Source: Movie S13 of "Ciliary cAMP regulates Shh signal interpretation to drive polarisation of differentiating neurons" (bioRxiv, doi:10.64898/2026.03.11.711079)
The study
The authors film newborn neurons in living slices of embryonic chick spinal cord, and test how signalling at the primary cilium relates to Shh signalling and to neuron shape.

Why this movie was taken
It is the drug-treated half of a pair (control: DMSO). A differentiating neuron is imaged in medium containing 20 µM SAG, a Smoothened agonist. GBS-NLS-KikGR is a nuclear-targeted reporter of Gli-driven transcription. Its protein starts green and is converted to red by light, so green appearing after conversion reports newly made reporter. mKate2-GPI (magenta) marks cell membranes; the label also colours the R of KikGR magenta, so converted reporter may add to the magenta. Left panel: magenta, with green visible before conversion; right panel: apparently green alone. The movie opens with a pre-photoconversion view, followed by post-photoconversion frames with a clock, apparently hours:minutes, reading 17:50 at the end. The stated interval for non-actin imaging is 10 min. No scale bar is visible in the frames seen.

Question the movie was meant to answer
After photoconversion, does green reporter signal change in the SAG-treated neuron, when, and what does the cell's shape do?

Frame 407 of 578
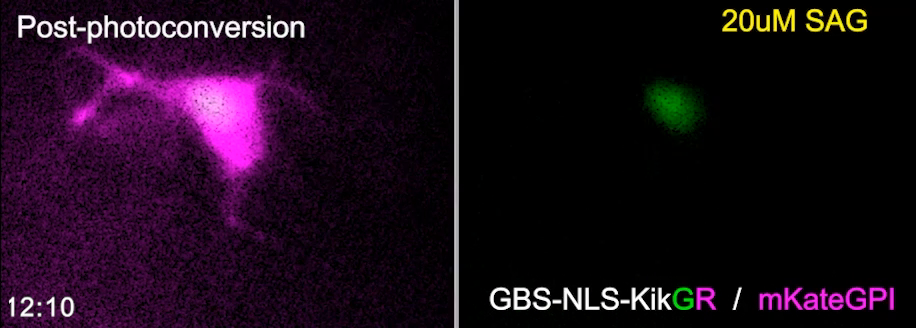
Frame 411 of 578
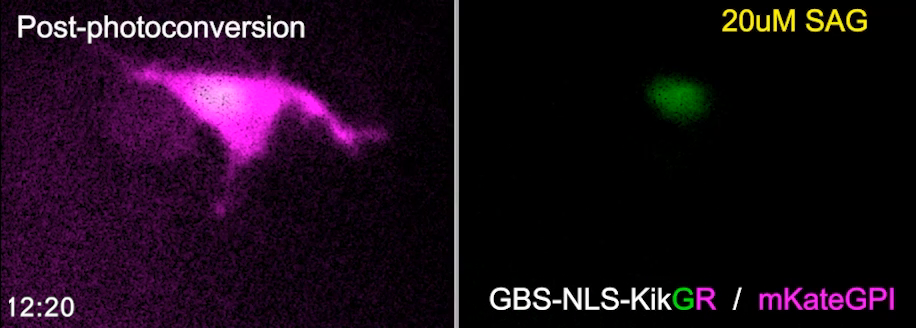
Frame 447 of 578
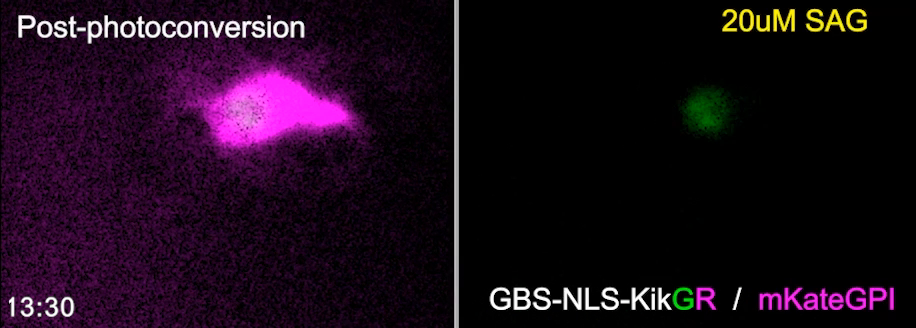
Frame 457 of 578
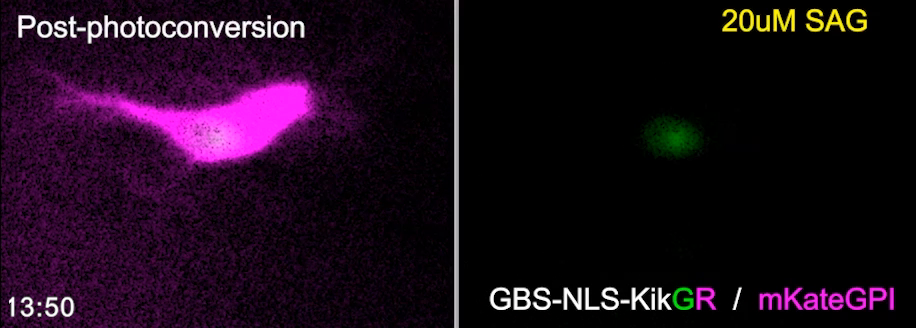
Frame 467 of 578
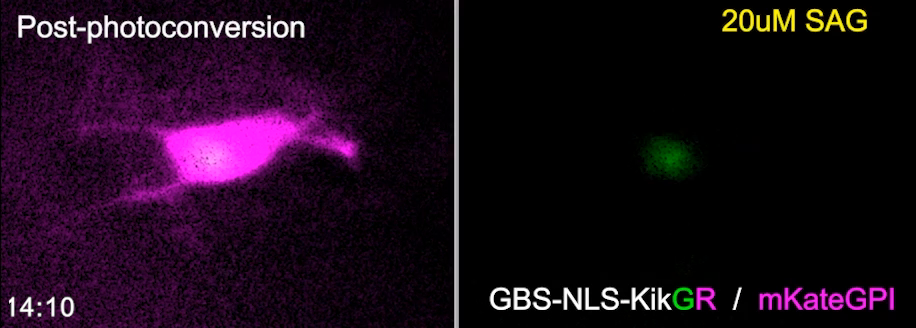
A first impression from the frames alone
Processes repeatedly switch dominance, with thin strands thickening as outgrowth elsewhere shrinks. The dominant side changes within 10-20 min at 12:10-12:20, 13:30-13:50 and 14:00-14:10, and around 17:10-17:50. New processes often begin as a thin strand and then fill, yet filled ones are soon lost. This may be competition for microtubules, membrane or cytoplasm in a cell unable to fix polarity. The DMSO neuron kept one lengthening process but was filmed for a shorter time. SAG, prolonged culture or light exposure could be responsible.

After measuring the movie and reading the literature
Drug-treated neuron keeps swapping its longest process
In one chick spinal neuron treated with a Smoothened agonist, the longer process changed sides five times in about six hours, but one side did not measurably shrink as the other grew; unstable processes under this drug are already the paper's own result.

A newborn spinal neuron normally settles on one ventral axon. This SAG-treated neuron does not. From 11:30 to 17:50 it throws out processes on several sides, some thickening from thin strands, and loses them again. With a margin, the longer side changes five times in 39 time points of one cell, whatever the threshold. Two of those five, at 17:20 and 17:40, are insecure because the vanished process persists as a blurred cloud; the 12:10 switch is doubtful for a similar reason. The 14:00-14:10 event is not a switch. Thickening is hard to judge because the magenta is clipped.

The tests that would establish cause could not be run: no long stage-matched DMSO film, low-light control, Gli block, volume or microtubule marker was available. The test of competition came out against it. If one side grew at the other's expense, their changes should be opposed; they are uncorrelated in every window, and both sides lengthen together as often as they move oppositely, 7 steps each. Strong competition would have been detected; weak competition might not.

I also followed a 20-minute alternation of whole-cell extension and retraction. It failed to repeat in the two earlier windows or in SAG movie S25, so I dropped it.

Other results cut against a simple drug effect. No side switch occurs in the first five hours of SAG, though tip direction does jump. DMSO movie S24 gave four measured switches, but its outline loses the distal axon, so that number is not trustworthy. By eye, 3 of 3 reduced-cAMP movies are unstable and 2 of 2 DMSO movies hold one ventral process; S12, the one control that segments well, keeps direction, with jumps in 3% of steps. These films are short and not stage-matched.

The source paper already reports the phenotype: multiple unstable projections in 25/30 SAG cells, and no mature axon in 15/21 SAG reporter cells. Figure 3D' shows this cell only to 6 h 30 min; Figure 5 and Figures S2-S6 contain no switch count or competition test. Unpolarised cortical neurons are known to extend and retract one neurite at a time, and actin waves widen hippocampal neurites before growth bursts.

The best reading is a neuron without a stabilised axon, showing ordinary unpolarised turnover. What is seen is switching in one cell; what remains untested is whether SAG, culture time or light causes it, and by what machinery.

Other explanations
1. Direct left-right competition for microtubules, membrane or cytoplasm (first reader): about 8%. For: some opposed steps (12:10-12:30, 13:30-13:50). Against: no anticorrelation in any window of S13 (-0.06, -0.05, 0.12) or in S25 (-0.05), with power for strong competition only. No microtubule or volume marker, so weak, delayed or out-of-plane competition is untested.
2. Processes coexist and leave the displayed plane: about 12% as main cause, a contributor at 12:00-12:10 and 17:10-17:50. For: blurred clouds. Against: sharp tips lengthen and collapse within focus at 13:30-14:40. The authors took 40-50 section stacks, so could settle it.
3. Prolonged culture or phototoxicity: about 10%. For: no side switch in the first 5 h, more later. Against: 16/17 DMSO reporter cells extend axons normally, and S12 and S24 keep a ventral process over about 5-6 h. No 18 h DMSO film was available.
4. Thickening as a display effect: likely contributes to the 'fill' part; magenta clips and the soma core grows; red reporter could add signal.

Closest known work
Nearest: PMC13538037 (opened). Unpolarised neurons in culture and mouse cortical slices alternate extension and retraction, one neurite extending at a time before retracting, tied to somatic actin waves. Same: repeated turnover with a changing winner. Differs: mouse cortical and hippocampal neurons, no Smo drug, actin imaged; its coordinated rhythm was not reproduced here.
PMC4805541 (opened): actin waves widen neurites, drive growth bursts, then retraction after about 30 min in rat hippocampal neurons. Same: thin shafts widening and being lost. Differs: culture, actin and microtubules measured.
PMC7252506 (opened): same group, chick; cilium disruption or Smo inhibition blocks or collapses axons. The opened passages do not describe alternating processes under SAG.
PMC4389351 (opening only, a check, not opened): cortical multipolar stage before polarity.
Left as new: a switch count in the unfigured late window of one SAG cell.

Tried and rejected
20-min extension-retraction lag: post hoc, one window, did not repeat. Raw sign flips (9 by length, 13 by area): count near ties. Left-right lead-lag in area: nothing beyond |r| 0.27. S11 direction score: thin processes missed, blank end frames included. S24 and S25 switch rates: distal axon lost from the contour, 14 of 89 S25 frames without a soma. Thickness as area/length: depends on clipping and merges branches. Blanking the text label truncates some upward tips at 11:50-13:20.

